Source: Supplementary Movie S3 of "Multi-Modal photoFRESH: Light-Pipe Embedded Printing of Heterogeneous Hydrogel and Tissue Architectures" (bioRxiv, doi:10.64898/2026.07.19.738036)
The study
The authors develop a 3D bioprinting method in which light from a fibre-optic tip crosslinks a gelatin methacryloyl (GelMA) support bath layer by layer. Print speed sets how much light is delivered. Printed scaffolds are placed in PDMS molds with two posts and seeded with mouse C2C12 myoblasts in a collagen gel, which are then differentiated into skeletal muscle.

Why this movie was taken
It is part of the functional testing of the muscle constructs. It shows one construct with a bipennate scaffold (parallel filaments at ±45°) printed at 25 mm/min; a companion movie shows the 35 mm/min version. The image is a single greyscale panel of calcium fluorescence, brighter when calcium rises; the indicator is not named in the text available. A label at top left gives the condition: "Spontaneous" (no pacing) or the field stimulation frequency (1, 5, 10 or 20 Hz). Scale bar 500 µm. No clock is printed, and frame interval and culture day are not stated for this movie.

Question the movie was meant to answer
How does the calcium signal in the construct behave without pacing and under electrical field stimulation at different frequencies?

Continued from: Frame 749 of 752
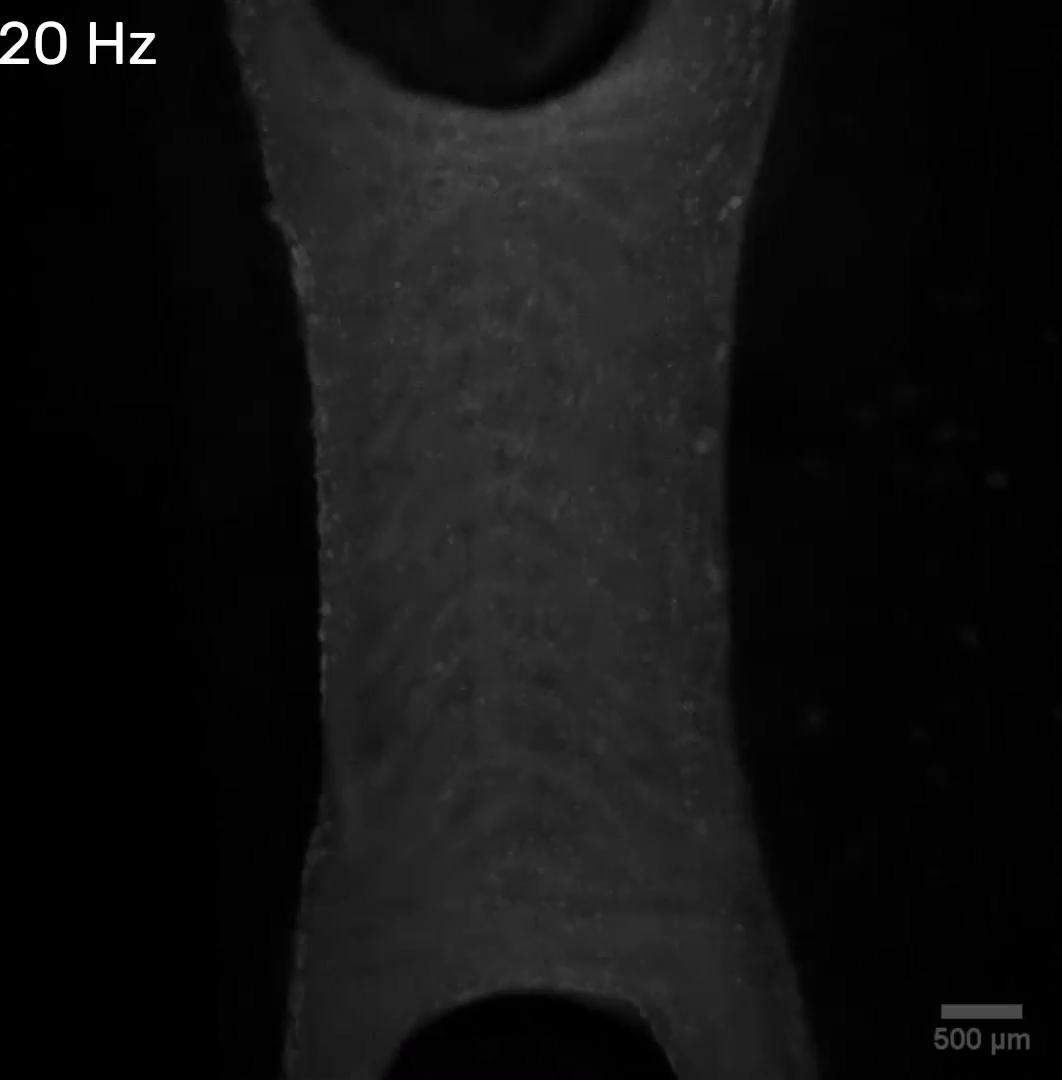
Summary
The construct is engineered skeletal muscle whose edge myotubes fire on their own and whose interior joins in when paced. In skeletal muscle, Cav1.1 opens RyR1, the sarcoplasmic reticulum releases calcium, and SERCA takes it back. Unpaced (frames 7–145), a 3 mm band along the right margin fired 22 times, and two short strips on the upper left margin fired with their own rhythms; resolvable interior cells stayed quiet. At 1 Hz, edge, interior and post-wrapping cells fired together near 175, 204, 235, 265 and 295. This 30-frame spacing suggests real-time playback at 30 frames per second. Right-margin firing persisted between the first pulses and died out by 233. At 5 Hz (307–445), cells answered every expected pulse, about 6.3 frames apart, and cleared calcium in between. At 10 Hz (457–593), calcium stayed raised with a reduced ripple, so transients were partly fused. At 20 Hz (601–745), it formed a nearly smooth plateau that sagged slowly and was still raised when the clip faded out. The tissue twitched by 15–35 µm with spontaneous, 1 Hz and 5 Hz releases, then held a displaced position at 10 and 20 Hz, consistent with held contraction; force itself is unmeasured.

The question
The movie answers this well in kind. Without pacing, calcium signals are frequent but confined mainly to the edges, and only partly synchronized. Pacing recruits the interior. Following is one-to-one at 1 Hz and 5 Hz; ripple of about a fifth of the left strip's brightness at 10 Hz, against about half at 5 Hz, shows partial fusion, and a few percent at 20 Hz shows near-complete fusion. Single pulses at 10 and 20 Hz are too fast for the views compared here. The companion construct shows the same sequence. Clip fades, scaling changes and a brightness step near 495 prevent comparing absolute amplitudes between conditions, and one construct per speed cannot establish an effect of print speed.

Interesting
First, spontaneous firing favoured the free edges, in several groups with different rhythms, and faded during 1 Hz pacing although the interior proved excitable. Edge myotubes may sit closer to threshold or be coupled along the margin; fairly sure of the pattern, unsure whether pacing silenced it. Map thresholds by region, block gap junctions, and compare with an unpaced recording of equal length.

Second, calcium cleared faster at 5 Hz than at 1 Hz: the left edge kept about half its rise four frames after a 1 Hz pulse but almost none at 5 Hz. Smaller release, faster SERCA uptake or briefer excitation could explain this; fairly sure of the difference, unsure of its cause. Fit single-myotube decays at high frame rate, with and without partial SERCA block, varying pulse interval.

Third, calcium sagged at both 10 and 20 Hz, most in the left-edge strip and little beside the upper post. Store depletion, RyR1 inactivation or missed action potentials are possible; fairly sure of the sag, unsure of the mechanism. Compare caffeine-evoked release before and after the train, record membrane voltage, and include an unpaced bleaching control.

